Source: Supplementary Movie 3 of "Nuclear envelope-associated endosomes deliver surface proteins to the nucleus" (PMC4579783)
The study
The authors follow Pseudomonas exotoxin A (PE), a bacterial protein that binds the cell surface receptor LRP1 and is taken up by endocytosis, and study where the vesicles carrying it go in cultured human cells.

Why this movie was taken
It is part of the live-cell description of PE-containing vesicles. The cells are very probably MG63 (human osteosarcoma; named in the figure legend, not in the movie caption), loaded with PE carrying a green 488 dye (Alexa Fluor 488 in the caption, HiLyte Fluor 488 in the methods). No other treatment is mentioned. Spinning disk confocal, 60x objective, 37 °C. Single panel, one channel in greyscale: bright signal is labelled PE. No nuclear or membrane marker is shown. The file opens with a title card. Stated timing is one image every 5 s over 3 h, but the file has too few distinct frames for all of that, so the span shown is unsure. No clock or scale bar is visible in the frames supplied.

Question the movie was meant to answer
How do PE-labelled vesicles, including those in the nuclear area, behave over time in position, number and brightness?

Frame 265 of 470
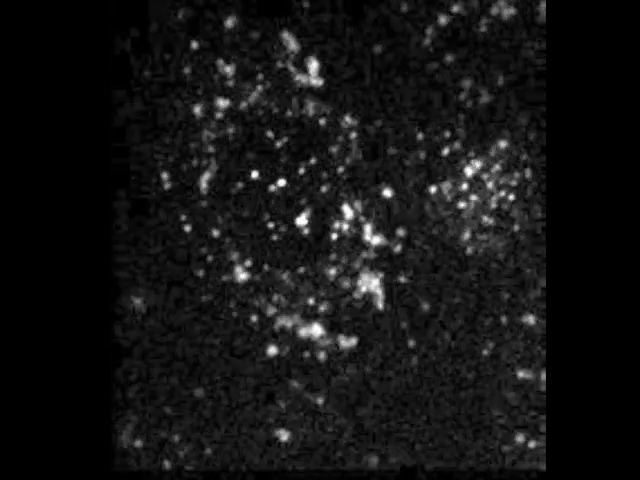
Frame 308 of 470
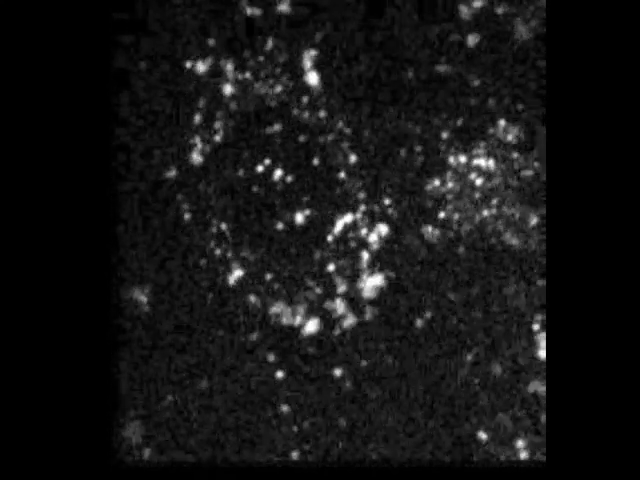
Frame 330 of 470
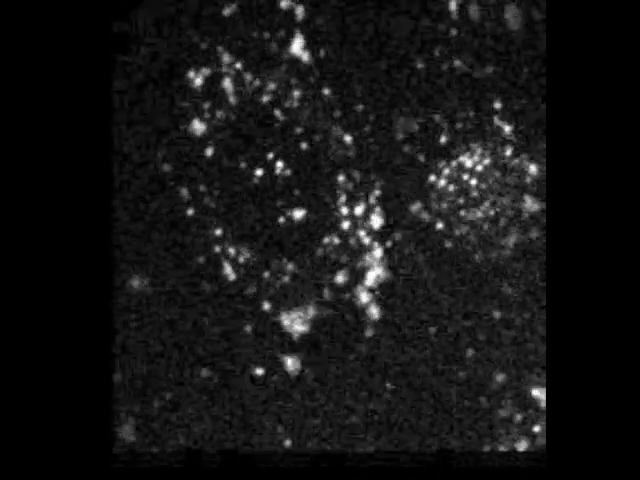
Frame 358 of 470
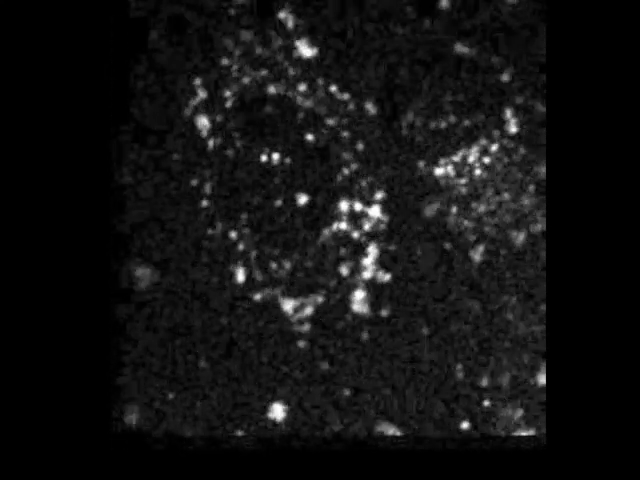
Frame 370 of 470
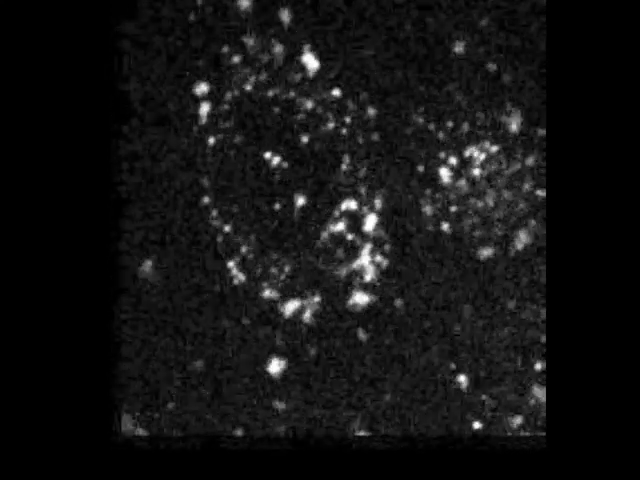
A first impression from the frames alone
The last nuclear-area endosomes stay sharp while the nuclear rim also looks sharp, so they may sit in nuclear-envelope invaginations. Seen: late in the movie the dark oval is large with a well-defined rim, as near mid-nucleus, and most small spots over it are gone. The upper pair or trio, the central body and its satellite remain compact and bright far from the rim, with no obvious blurring. Known: nuclear envelopes can form deep folds that carry cytoplasm, and endosomes have been reported in such folds in other cells. Inference: if the focal plane moved inward, surface endosomes would drop out and those deep in folds would stay. The survivors would then be a distinct population, and their alignment and confinement would follow the shape of a fold. This would reconcile the focus-shift explanation of the falling count with a real nuclear association. An upper or lower surface still within the optical section is the main alternative.

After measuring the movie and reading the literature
Last toxin vesicles probably sit on nuclear surface
In one cell, the last three bright toxin-filled objects over the nucleus stay crisp, but two of them can be followed from the start, in focus beside vesicles that later vanish, and a 3D stack of another cell shows such vesicles on the top and bottom of a smooth nucleus, so folds in the nucleus are not needed to explain them.

The test that would settle this, depth and lamin measured on the survivors, cannot be run: the movie has one plane, one channel and one cell.

After uptake, PE-carrying endosomes gather over the nucleus and dwindle. The first reader saw that the last few stay sharp far from the rim and proposed that they sit in folds of the nuclear envelope.

The survivors are real: strong spots in a central ellipse fall from 19.8 to 7.0 per frame, leaving three bright objects. The left member of the upper pair keeps its width from frame 102 to the end (7.4 and 7.2 px). The central body is a cluster 10-13 px wide, not a compact spot, and the rim does not sharpen (9.5 and 9.1 px). Two of three survivors were in focus beside the vesicles later lost, and among the brightest, from the start; the right one is secure only from about frame 116.

Movie 1, a fixed cell with lamin, is the nearest test of location. Its inner nuclear area holds 61 PE spots at the bottom surface and up to 34 at the top, and none in all 21 decoded frames between; 11-20 rim spots are detected in the sampled mid-planes. The lamin outline is smooth. Blurred to an inferred 1 um section, the stack shows 13-24 compact inner spots together with 18 rim spots. So an ordinary section of a flat nucleus can show both.

Results against me: late in the movie the other interior spots are broader (8.6 px at frame 350) than the left survivor (7.0 px), as a depth difference would give. A curved surface explains this as well as a fold, but it makes a late focus or shape change plausible, despite Perfect Focus. Looser detection in Movie 1 returns 0-4 faint inner peaks per mid-plane frame and spots near the margin. Lamin puncta inside the nucleus prevent a numerical exclusion of folds. Track endings were undecided.

The paper already places these vesicles on the top or bottom of the nucleus (Fig. 1b-c; Supp. Fig. 2d) and shows this cell with five left at 3 h (Fig. 3c). Its EM panels show gently curved envelope. Fold-associated endosomes are known for Rab7-positive late endosomes elsewhere (PMC5362417); PE vesicles were reported without Rab7 overlap.

Seen: survivors, their widths, and surface location in one other cell. Inferred: that these survivors are also on the surface. Untested: their depth and why they last. Fold reading: about 6-7%.

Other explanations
A. Survivors in nuclear-envelope invaginations: about 7%. For: known in other cells; depth here unknown; late width contrast. Against: 0 inner mid-nuclear PE spots in 21 of 21 frames of the 1 nucleus that can test it, smooth lamin outline. The pair's spacing goes 20, 30, 15 px and its angle -40, +19, -7 degrees, so it is not held to a fixed line; a moving fold is not excluded, and the first value uses the insecure early identity of the right member. The source reports no PE-Rab7 overlap, whereas the known fold-associated endosomes are Rab7-positive.
B. Focus or nuclear-shape change removes many surface spots. A contributor to the count, compatible with the best explanation; about 45%. For: in the blurred Movie 1 stack a step of 12 movie frames (inferred about 0.8 um) drops inner spots from 44 to 13 with width 7.2 to 7.8 px, much like the late widening in the main movie; the neighbour cell's spots go from 17 to about 30 and sharpen from 9.2 to 7.6 px mid-movie. Against: Perfect Focus; rim width constant. Undecided: of 48 isolated long tracks that end, 25% broaden by more than 10% and 33% dim by more than 20%.
C. Survivors inside nucleoplasm, or in another cell layer above: about 8% together; no intranuclear spots in Movie 1.

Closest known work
Nearest: PMC4579783 (source, opened): same vesicles and same cell, fall to 5; population on top and bottom nuclear surfaces, not folds. Nothing in my result is left as new beyond the observation that two bright survivors were already in focus at the start.
PMC5362417 (Rappa 2017, passages opened): Rab7+ late endosomes in nuclear envelope invaginations with CD9+ extracellular-vesicle cargo, also in live cells. Same idea as the fold reading; differs in cargo, cells and Rab7 identity.
PMC11189978 (opened in part): endosomes docked in double-walled invaginations by EM in polyQ-expressing Drosophila enterocytes. Differs in organism and model.
PMC6721735 (NAE review, searched inside): no passage placing these endosomes in folds was returned.
Abstracts or openings only: PMC10415338, PMC7563309, PMC8363911, PMC3976414, PMC7073215.

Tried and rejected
Gaussian-fit run without output, replaced by a grid fit. Wide-sigma tracker hit its 5 px limit beside neighbours, replaced by half-maximum widths. Two failed nuclear masks for Movie 1: a check included cytoplasm, a check was too small; only the mask of checks (82,708 px, agreeing with) is used. Oval-area growth is not used as proof of nuclear or focal change. Lamin signal inside the nucleus is punctate: maximum filter response 49-62 at frames 187-207, against a rim median of 14 at 187, 98 at 195, 109 at 199 and 59 at 207, so this measure does not exclude folds, and their absence rests on the images and on the lack of inner PE spots. The claim that all survivors are the brightest was tested and narrowed to 2 of 3. Track endings did not separate defocus from content loss.

